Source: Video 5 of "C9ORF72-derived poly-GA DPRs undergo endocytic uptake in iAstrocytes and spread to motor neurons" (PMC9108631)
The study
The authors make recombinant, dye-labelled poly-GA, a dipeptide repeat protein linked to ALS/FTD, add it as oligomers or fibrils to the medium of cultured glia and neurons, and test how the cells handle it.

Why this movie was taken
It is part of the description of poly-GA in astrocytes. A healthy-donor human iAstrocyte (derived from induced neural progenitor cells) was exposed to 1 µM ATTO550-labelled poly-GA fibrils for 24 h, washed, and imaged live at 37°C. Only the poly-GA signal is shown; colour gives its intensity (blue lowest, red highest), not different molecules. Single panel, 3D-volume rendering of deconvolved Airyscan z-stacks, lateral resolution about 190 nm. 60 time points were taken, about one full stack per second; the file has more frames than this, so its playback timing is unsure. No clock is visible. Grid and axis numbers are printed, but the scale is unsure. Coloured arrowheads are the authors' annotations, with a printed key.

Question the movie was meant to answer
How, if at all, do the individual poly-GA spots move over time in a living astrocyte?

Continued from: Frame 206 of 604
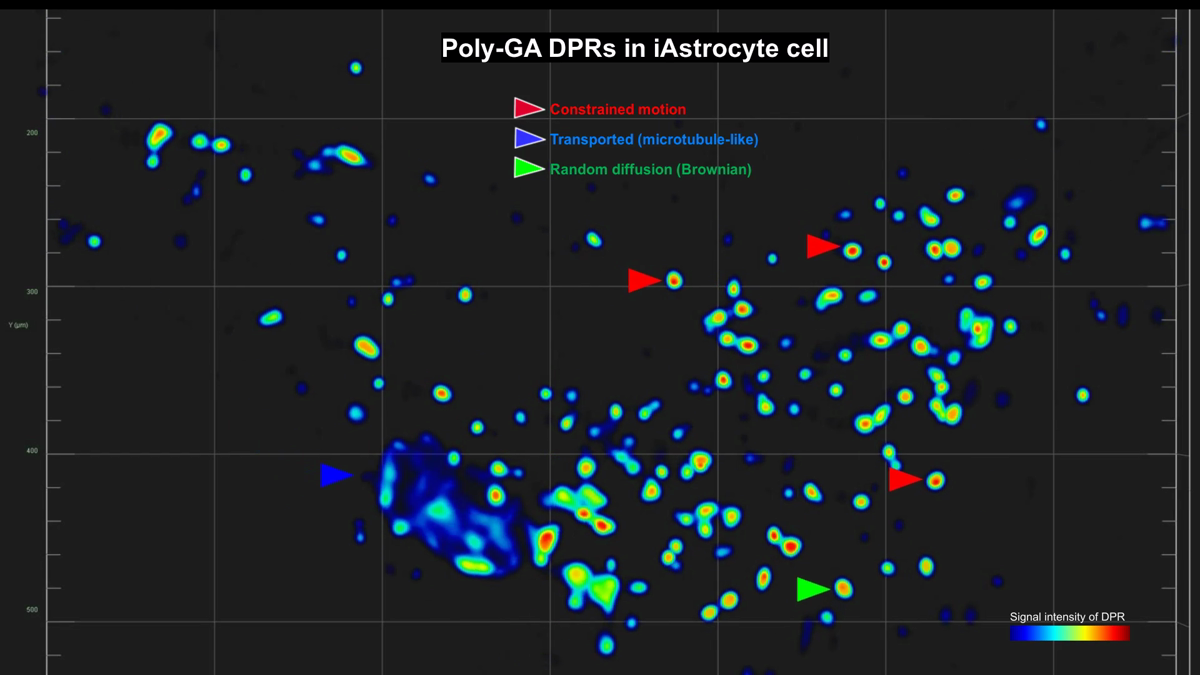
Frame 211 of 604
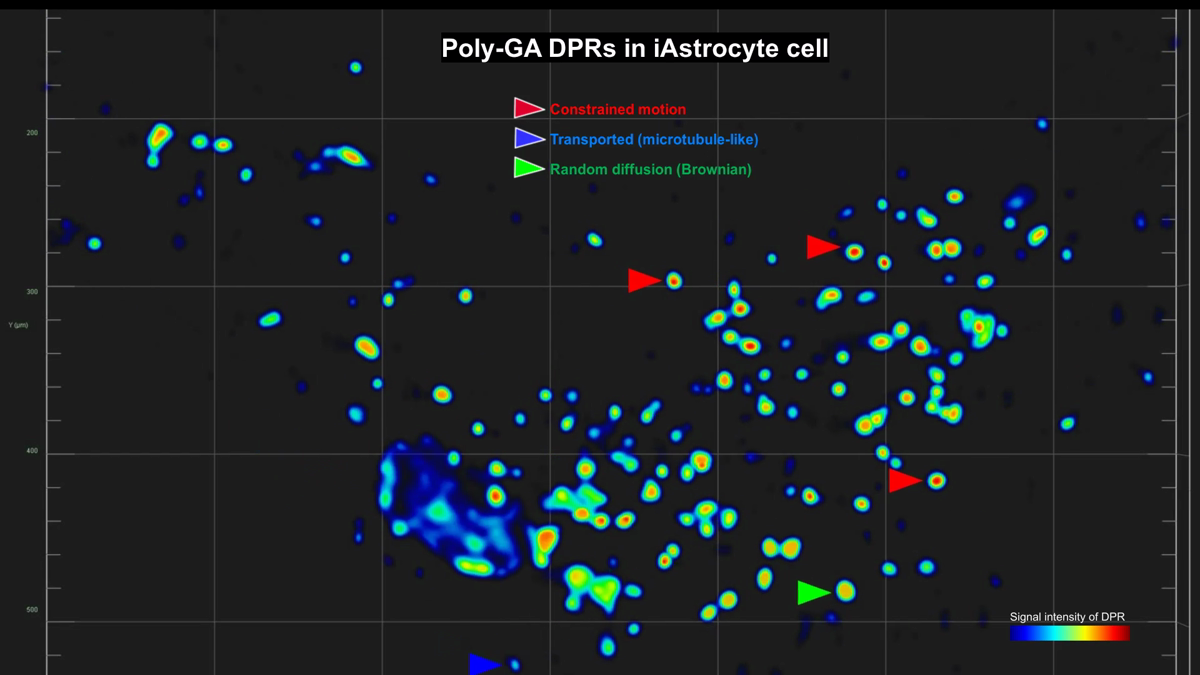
The astrocyte lets a bright elongated poly-GA packet beside the upper large deposit come apart. In one update it becomes two compact beads, one still near the deposit and the other about its own width farther out. This fits two packets that had been touching or overlapping in depth, so the earlier brightening and lengthening there need not have been one packet tilting. Division of a compartment would look similar, and one step cannot show whether a motor pulled them apart.

A peripheral packet on the far side of the main group steps about two of its own widths while its neighbours hold still, having already shifted in the last update after a long rest; a brief motor run would do this. The two beads near the diffusing packet swing level. The unmarked packet that has been moving inward reaches the edge of the large irregular cluster.

The smudge at the oval body's edge is gone, so delivery there is unconfirmed; it may have left the imaged depth. The transported marker now points to a different faint bead, newly visible at the field edge, with no track yet. The constrained three barely shift.

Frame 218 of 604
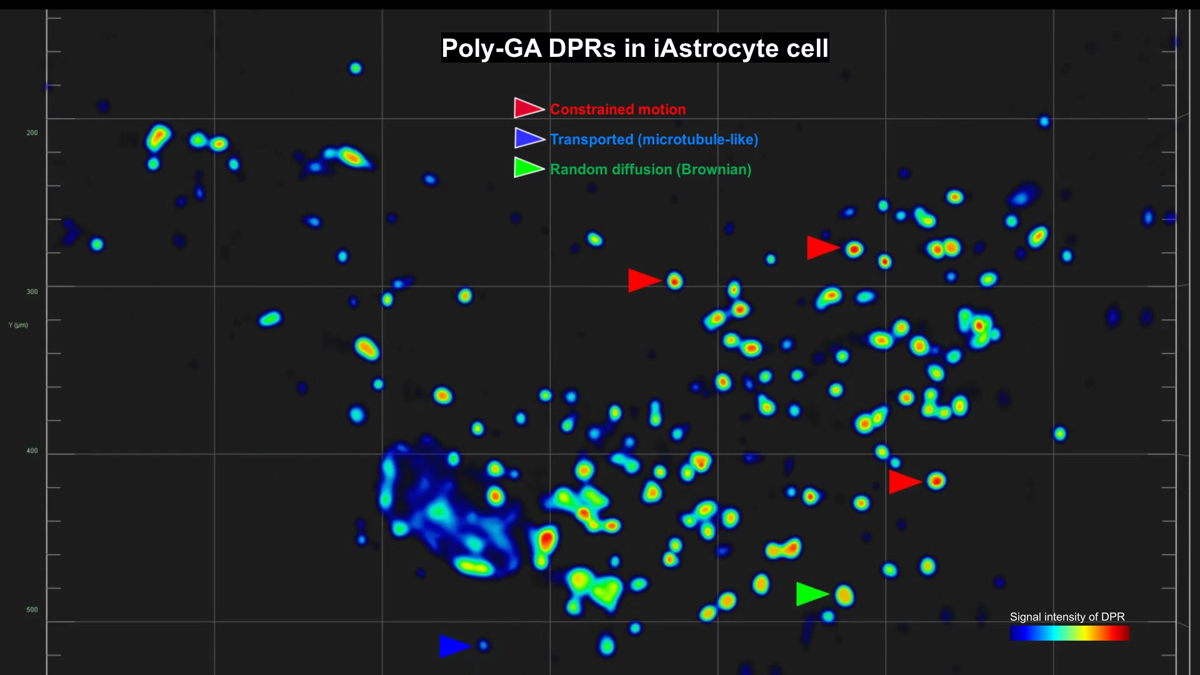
The astrocyte appears to carry the newly marked transported packet several of its own widths in from the field edge and nearer the large oval body, while most neighbours hold still. A motor pull would explain so long a step, but this is one displacement between two stacks, so its path and persistence are unknown. On the far side, the unmarked packet that had travelled inward without reversing now presses against the large irregular cluster. Contact at the end of a directed run fits delivery to a held compartment, but no mixing or fusion is shown.

The outer bead that had parted from the upper large deposit returns and touches it again. This reversal favours loosely tethered or jostling neighbours over the division I left open. Likewise, the two beads near the diffusing packet close back into a two-lobed body, suggesting a flexible link or shared confinement.

Toward the cell's opposite side, the lower end of a small cluster opens into two beads, and a peripheral packet beyond it shifts by up to its own width. The diffusing packet moves less than its width, and the constrained three barely shift. Everything changes in one update and then stays still, so the stillness is a repeated stack.

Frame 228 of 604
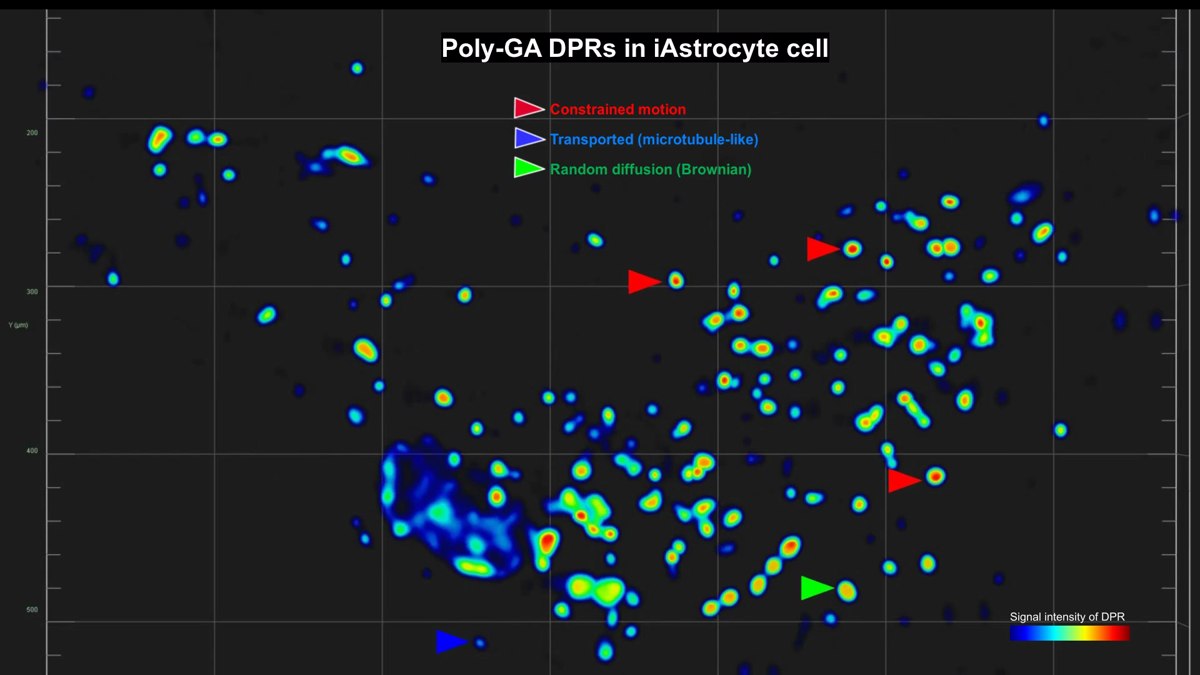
The astrocyte probably hauls one peripheral poly-GA packet, far out beyond the oval body, by motors: it travels a few of its own widths roughly inward over two successive updates, then stops while its neighbours hold still. The marked transported packet only creeps, so its long jump last time was not sustained.

From the underside of the lower large deposit, a lobe comes away as a separate bead about its own width off, leaving a simpler two-lobed outline. The deposit is therefore partly a heap of separable packets rather than one solid aggregate.

Elsewhere, small groups rearrange in place. The two-lobed body near the diffusing packet swings steeper and its lower lobe reaches a neighbouring bead, leaving three in a line. On the opposite side, a cluster straightens into a slanting chain. Flexible links or alignment along a shared filament could explain both, but no filaments are labelled.

Above the lower large deposits, part of an upright pair moves onto a faint bead and ends as one compact, brighter spot. That could be docking or overlap; fusion is not shown.

The diffusing packet shifts, then partly returns, as loose confinement or diffusion would allow. The constrained three barely move.

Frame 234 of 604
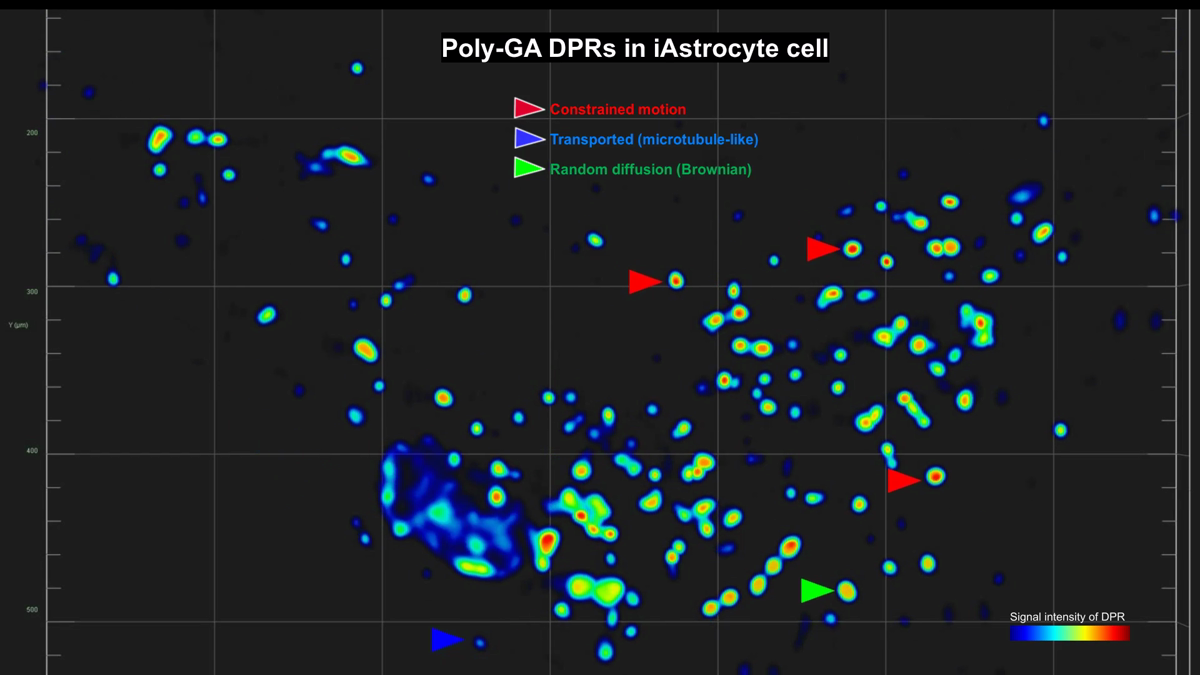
The astrocyte shows no resolvable poly-GA movement here. The transported, randomly diffusing and constrained packets all hold position, and the three-bead line near the diffusing packet, the slanting chain and the deposits beside the oval body keep their exact arrangement. Small vesicles in a living cell at 37°C should jitter at least slightly, so a standstill shared by every class is most likely the same stack shown again rather than a halt in traffic. Only the authors' arrowheads for the transported and diffusing packets slide a little, and their packets do not follow.

The interval therefore cannot show whether the transported packet has paused, or whether the line and chain are stable links. The compact spot above the lower large deposits is also unchanged, but without a new time point this does not help separate docking from overlap.

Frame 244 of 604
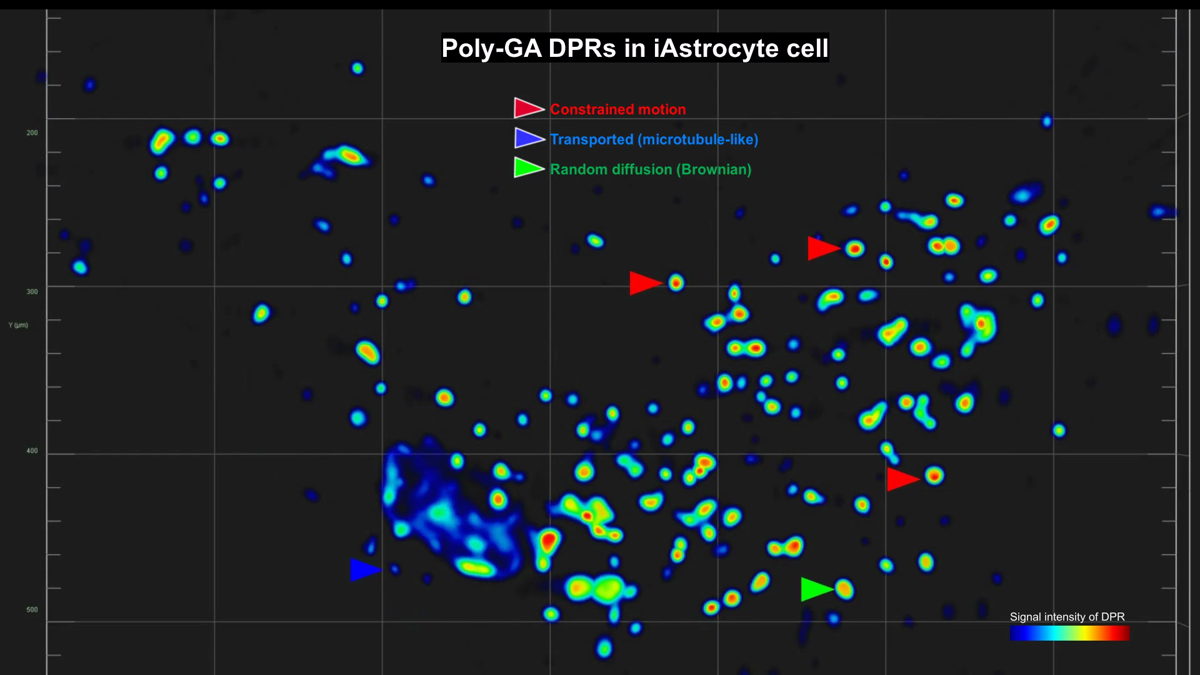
The astrocyte now carries the marked transported packet in a sustained run, strong evidence here for motor haulage. After barely moving at first, it makes two successive long steps of similar length in broadly the same direction while most neighbours hold still. Its second step bends along the oval body's outer flank, so it may be following a curved microtubule around that body rather than heading straight into it. The slow creep I noted earlier therefore looks like a pause between runs.

From the large irregular cluster, a bead leaves the flank where the inward-moving packet had arrived and steps back out along nearly the same line. It may be that packet reversing, although the two were briefly unresolved; a return along one line would fit opposing motors on one microtubule better than fusion with the cluster.

Linked groups loosen. In the three-bead line near the diffusing packet, the middle bead swings up beside the upper one, leaving the lower bead alone; the upper bead of the slanting chain also separates. Neither was a rigid aggregate, and a lasting common filament looks less likely.

Far outside the main group, a packet jumps outward in the last update, possibly by a motor pull. The diffusing packet and the constrained three shift similarly little, so this interval does not distinguish those classes.

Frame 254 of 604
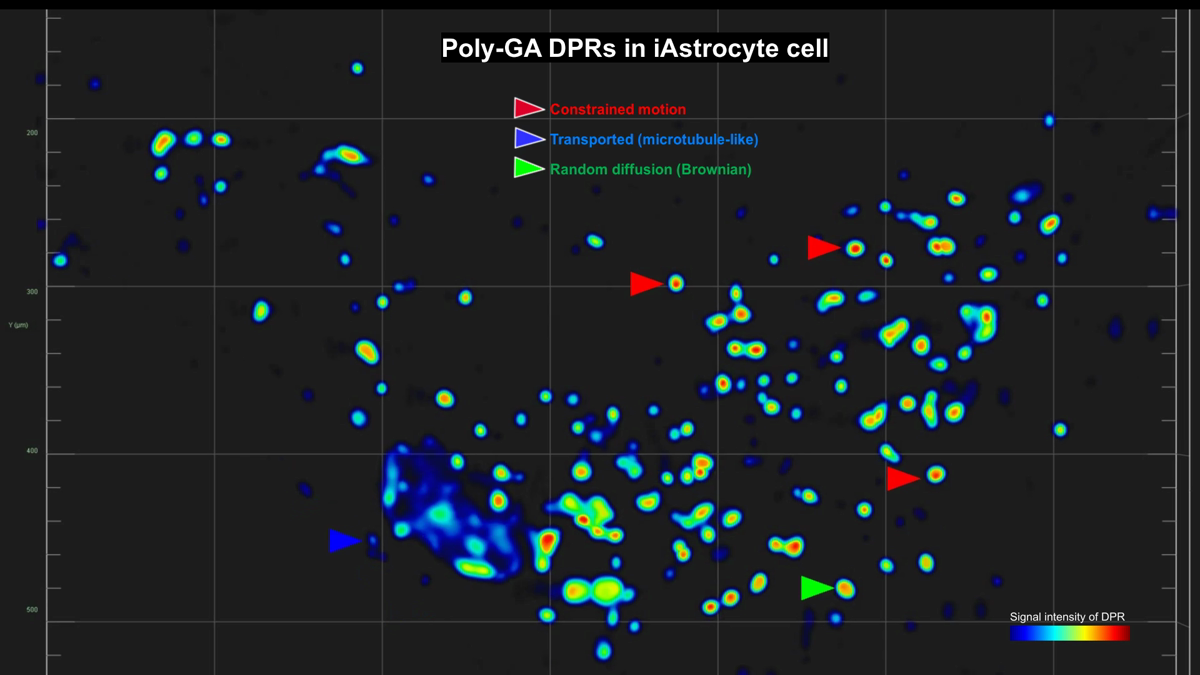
The astrocyte probably carries the marked transported packet farther around the oval body's outer flank, continuing the curved course that suggested a bent microtubule. In a single update the packet leaves its old place, and the authors' marker now points to a faint bead farther along, with a dimmer smudge just behind it. However, a faint elongated body already lay there, so the packet may have passed it, met it, or simply be that trailing smudge; this step supports haulage less firmly than the previous two.

On the far side of the main group, a large irregular cluster loses its lower arm, which becomes a separate bead, so the arm was probably a neighbouring packet rather than part of one solid aggregate. Below it, a bright packet closes on an elongated neighbour that swings more upright, fitting loose confinement or a brief pull. A peripheral bead on the opposite side steps outward more than its width.

The diffusing and constrained packets barely shift.

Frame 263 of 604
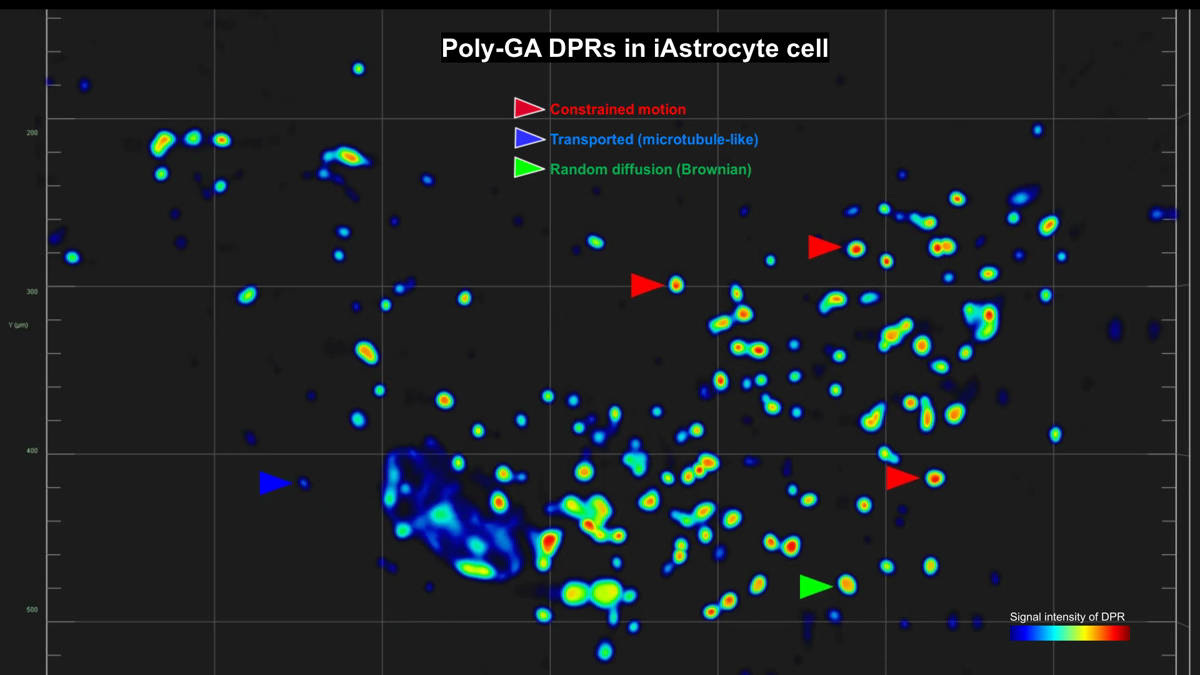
The astrocyte sends the marked transported packet away from the large oval body in two successive long steps along a nearly straight course, while most neighbours hold still. It leaves behind the faint smudge that trailed it, so it was probably passing that material rather than joining it, and my earlier doubt about the last step eases. A second, unmarked faint packet ahead moves in the same direction in step with it, and the marked packet ends almost where this leader began. Two cargoes on nearly one path fit motors working along a shared microtubule or bundle. Local cytoplasmic flow could also carry both, although nearby packets do not follow.

The earlier inward approach was therefore not delivery to the oval body. If that body is nuclear, this leg would suit kinesin, but microtubule polarity is unknown.

A brighter elongated packet farther out also tilts and creeps outward. The diffusing and constrained packets again shift only slightly.

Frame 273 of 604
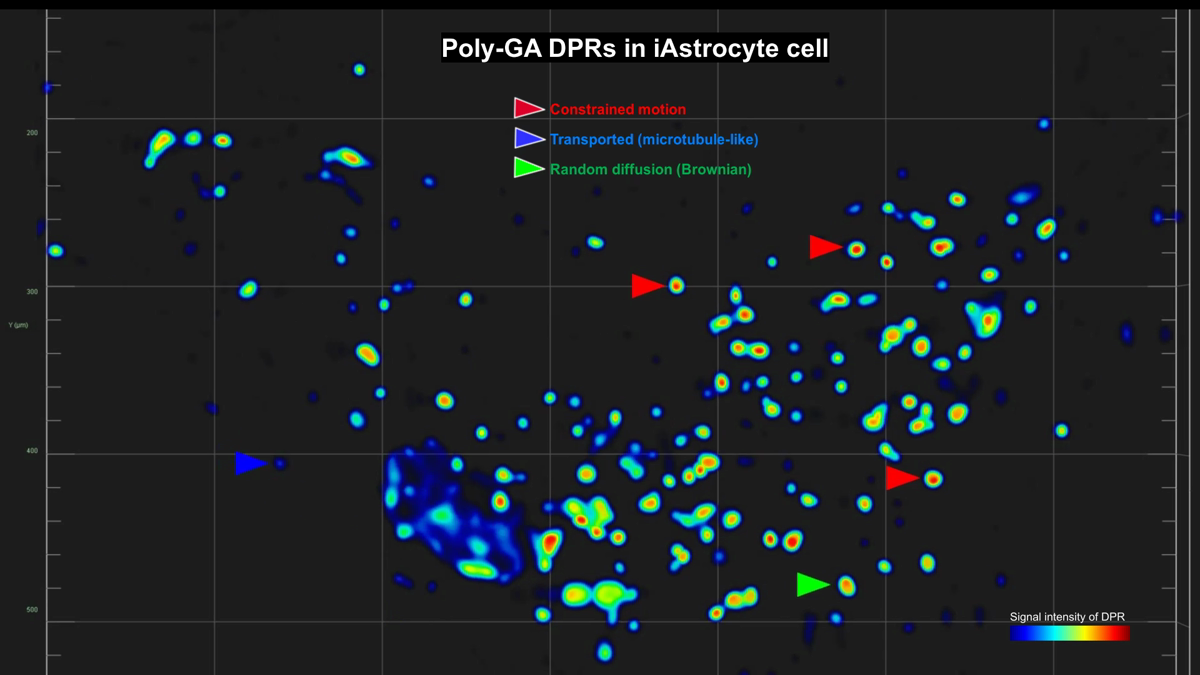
The astrocyte keeps hauling the marked transported packet away from the oval body: it takes two more steps along nearly the same line while most neighbours stay put. The unmarked leader also advances, but farther per step, so the gap between them widens. Similar headings at different speeds fit separately driven cargoes on a shared microtubule or bundle better than cytoplasmic flow carrying both equally, though neighbouring tracks are possible. Both then stop together with everything else, probably a repeated stack.

Out at the periphery, a brighter packet jumps outward by more than its width. Nearby, a bead closes on a larger elongated packet in two updates and becomes its narrow tail. This could be docking or overlap in depth; fusion is not shown.

In the three-bead group near the diffusing packet, the upper bead drops against the middle one, again suggesting flexible links or shared confinement. The diffusing and constrained packets barely shift.

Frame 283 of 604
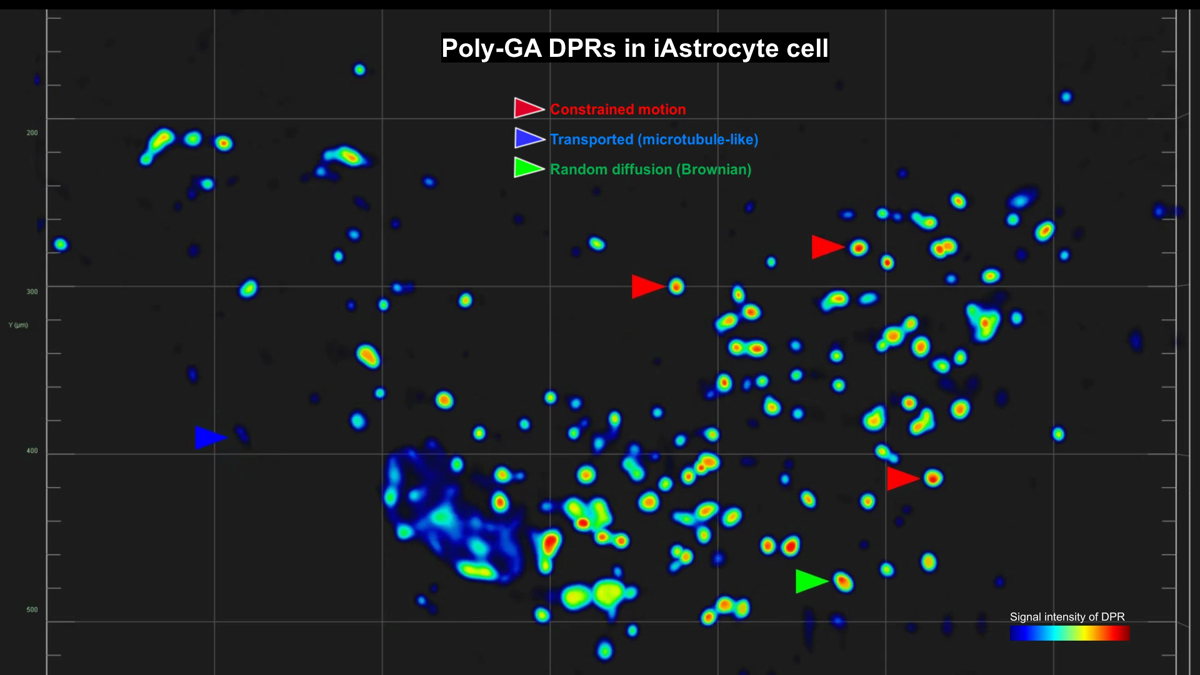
The astrocyte continues to haul the marked transported packet outward from the oval body: it makes a short step, then a longer one, while most neighbours stay nearly still. The unmarked leader also takes a short step followed by a longer one, veering more sharply, but it now covers slightly less distance than the marked packet and the gap narrows. The leader is therefore not consistently faster, as my last note implied. Changing relative speed still fits separate motor-driven cargoes on a shared or neighbouring track, although matching step lengths could reflect uneven playback or local flow. The marked packet ends stretched, perhaps by motor pulling or movement during stack acquisition.

At the opposite periphery, another bead runs outward in two similar-direction updates, another likely motor run. Below it, a small bead closes onto the large irregular cluster until they touch; docking or overlap is possible, but fusion is not shown. The diffusing packet shifts by less than its width, and the constrained three barely move.

